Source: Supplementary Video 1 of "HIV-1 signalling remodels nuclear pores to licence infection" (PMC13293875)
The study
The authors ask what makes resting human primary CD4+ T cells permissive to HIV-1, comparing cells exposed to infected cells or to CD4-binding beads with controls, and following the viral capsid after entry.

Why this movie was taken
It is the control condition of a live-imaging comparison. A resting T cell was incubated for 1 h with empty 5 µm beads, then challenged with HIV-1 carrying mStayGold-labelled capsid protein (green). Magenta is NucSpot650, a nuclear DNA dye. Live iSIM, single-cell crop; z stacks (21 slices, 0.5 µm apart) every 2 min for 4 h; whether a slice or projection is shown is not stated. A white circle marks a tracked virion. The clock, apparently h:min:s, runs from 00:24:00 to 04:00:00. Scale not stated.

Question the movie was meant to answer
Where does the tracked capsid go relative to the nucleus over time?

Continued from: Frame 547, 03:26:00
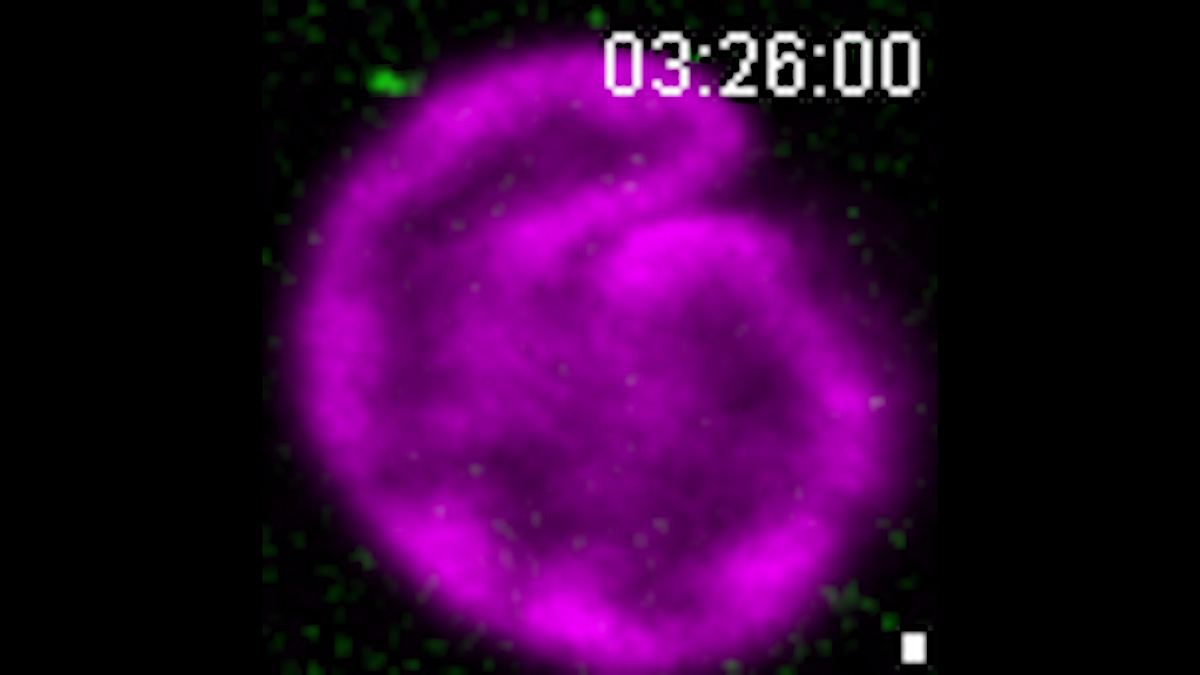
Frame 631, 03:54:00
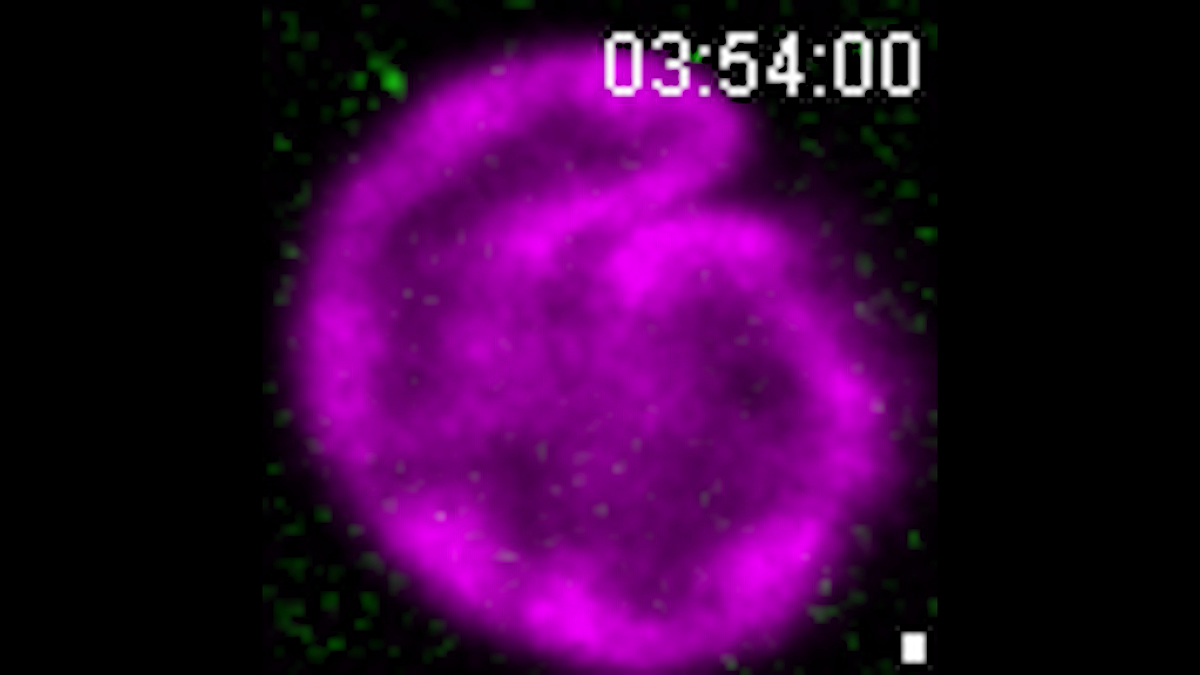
The resting cell remains quiet, and the tracked virion still makes no sustained approach to the nucleus. Rim chromatin turns by no more than a degree or so and the cleft stays open. The dense chromatin beneath its lower lip changes only slightly in definition, as flexing or focus could cause, so the quiet state has now lasted close to an hour and a half.

The virion's label is elongated along the rim until 3:30, then compact by 3:34 near where its dim tail had been. From 3:40 a fainter part usually lies on its outer side, away from the chromatin. The bright end has therefore swapped again, which suits a small cluster turning or flickering better than capsid transport. The label is dimmer in most later frames; depth, bleaching or label loss could each contribute. A gap to the chromatin remains.

Tiny points over the far rim and one interior block recur in nearly fixed places, like the suspected detector points; other interior specks are scattered, so nuclear entry is not supported.

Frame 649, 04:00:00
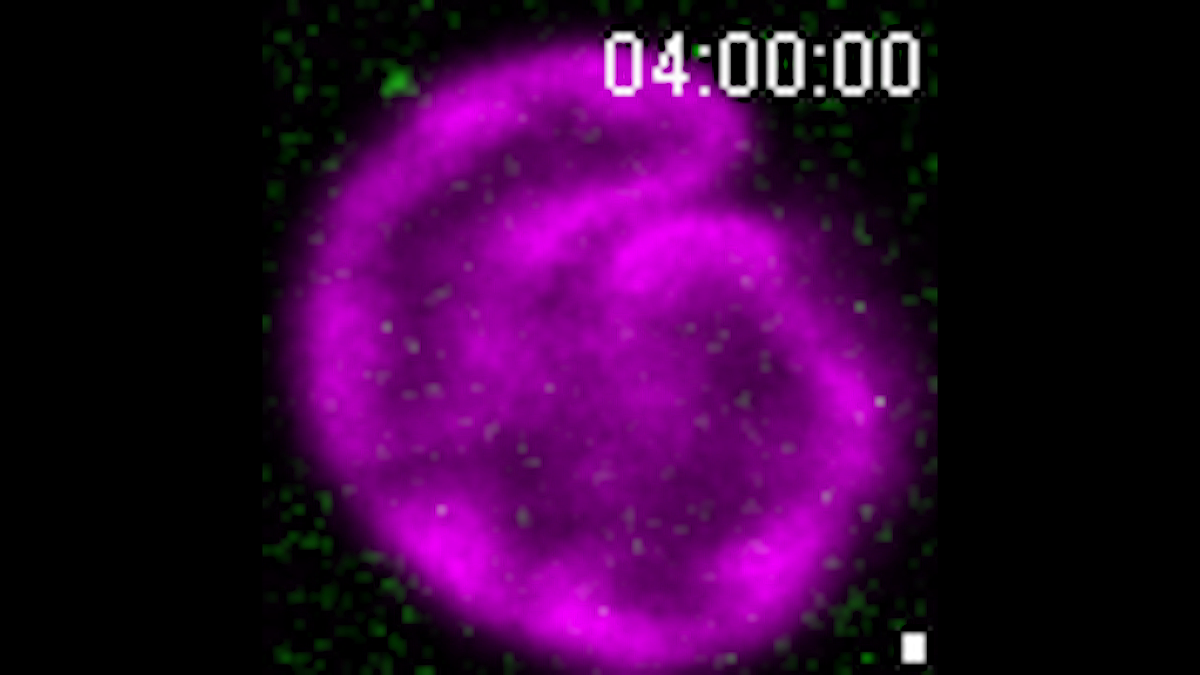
The resting cell ends the recording much as it has been since about 2:30, with a quiet nucleus and the tracked virion still outside it. The rim chromatin does not turn measurably and the cleft stays open; the dense chromatin beneath its lower lip only alternates between smoother and thicker outlines, as slight flexing or focus would cause. The virion's label dims at 3:56, brightens at 3:58 and is compact by 4:00, within about 1–2% of the nuclear width of its 3:54 position and about 4% of that width from the chromatin edge. The fixed camera points persist, and other interior specks do not.

If this is one particle throughout, it spent over three hours near the rim, with several overlaps, the longest about twenty minutes, but no demonstrated docking or entry. In the companion movie of an Env-bead-stimulated cell, by contrast, the circled capsid comes to lie over the chromatin by 2:24 and can still be seen there afterwards, so a capsid entering this nucleus with similar brightness should have been visible. The difference fits a poorly permissive resting cell. Yet without membrane or fusion markers, a virion that never fused and a capsid stalled in cytoplasm remain indistinguishable, and one particle cannot establish what the beads did.

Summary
A resting CD4+ T cell keeps much of its genome as dense heterochromatin against the nuclear envelope. For infection, HIV-1 must fuse, cross a thin cytoplasm and deliver its capsid to a nuclear pore; other work shows that quiescent cells block infection at reverse transcription (PMC3494655), although cell-to-cell spread can infect resting memory cells (PMC9350556). Here the nucleus turned about 22 degrees in the first two minutes and then rocked back and forth by roughly 3–10 degrees until about 1:38, while a cleft at its notched flank opened and narrowed in step, probably through cytoskeletal forces plus some tilting. Chromatin blocks largely kept their order.

A capsid-labelled virion or small cluster appeared at the nuclear rim at 46 min and was circled at 56. It moved loosely with the cell, touched the blurred chromatin edge briefly at 48 min, 70 min and 1:26, and lay against it from about 1:52 to 2:14 before backing off. It faded and recovered repeatedly, probably by moving in depth. At 2:16–2:24 the nucleus shifted and changed shape once more, taking the virion with it; thereafter both were nearly still, with the cleft open. At 4:00 a dimmer capsid-label spot remained just outside the chromatin. The tiny spot beside the notched flank and one recurrent speck over the nucleus keep a constant spacing all through the movie, so they are fixed camera points and not capsids.

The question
The tracked particle stays near the nuclear rim, about a quarter-turn from the notch, with no sustained inward movement and no demonstrated docking or entry. The frames at 1:00, 2:20 and 4:00 show it outside the chromatin; 1:10 and 1:52–2:14 show its closest approaches. The longest, some twenty minutes, could be reversible contact at the envelope or a surface particle overlapping the edge. Its identity is uncertain across the fadings, especially 1:14–1:22 and 2:08–2:16. This is the control movie: the companion circles its virion at 24 min and 2:24, as its caption states. There the capsid hugs the nuclear edge for over an hour and comes to lie over the chromatin by 2:24, still visible, so comparable entry here should have been seen; a much dimmer capsid could be missed over the nucleus. Without membrane, envelope or fusion markers, a virion that never fused and a capsid stalled in cytoplasm look alike. One particle in each of two cells fits poor permissiveness without stimulation but cannot establish it or show what the beads did.

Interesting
1. The nucleus rocks, then quiets after about 1:38 apart from one shift at 2:16–2:24. The companion cell's nucleus also turns most at the start and least at the end, so the quieting is probably not an effect of the empty beads. Waning motor or cortical activity, firmer adhesion or phototoxicity could cause it. I am fairly sure of the quieting, not its cause. Label membrane and microtubules, vary the light dose, and inhibit dynein or actin.

2. The nuclear cleft is deep and lasting, clearest at 2:20 and 4:00, and the companion nucleus is also cleft. It could house the centrosome and bring envelope and pores deep into the nucleus, yet the tracked particle never uses it. I am confident of the fold but guessing about its role. Label lamin, pores and centrosome, and map capsids in 3D across many cells.

3. The virion signal changes between compact, tailed and double forms, its bright end swaps sides, and it loses brightness over the last hour. This suggests a small cluster or a virion on a membrane projection, with bleaching or depth adding to the dimming; confidence is low, since motion during the z stack could mimic it. Faster single-plane imaging with membrane and fusion reporters, with and without a fusion inhibitor, would test this.

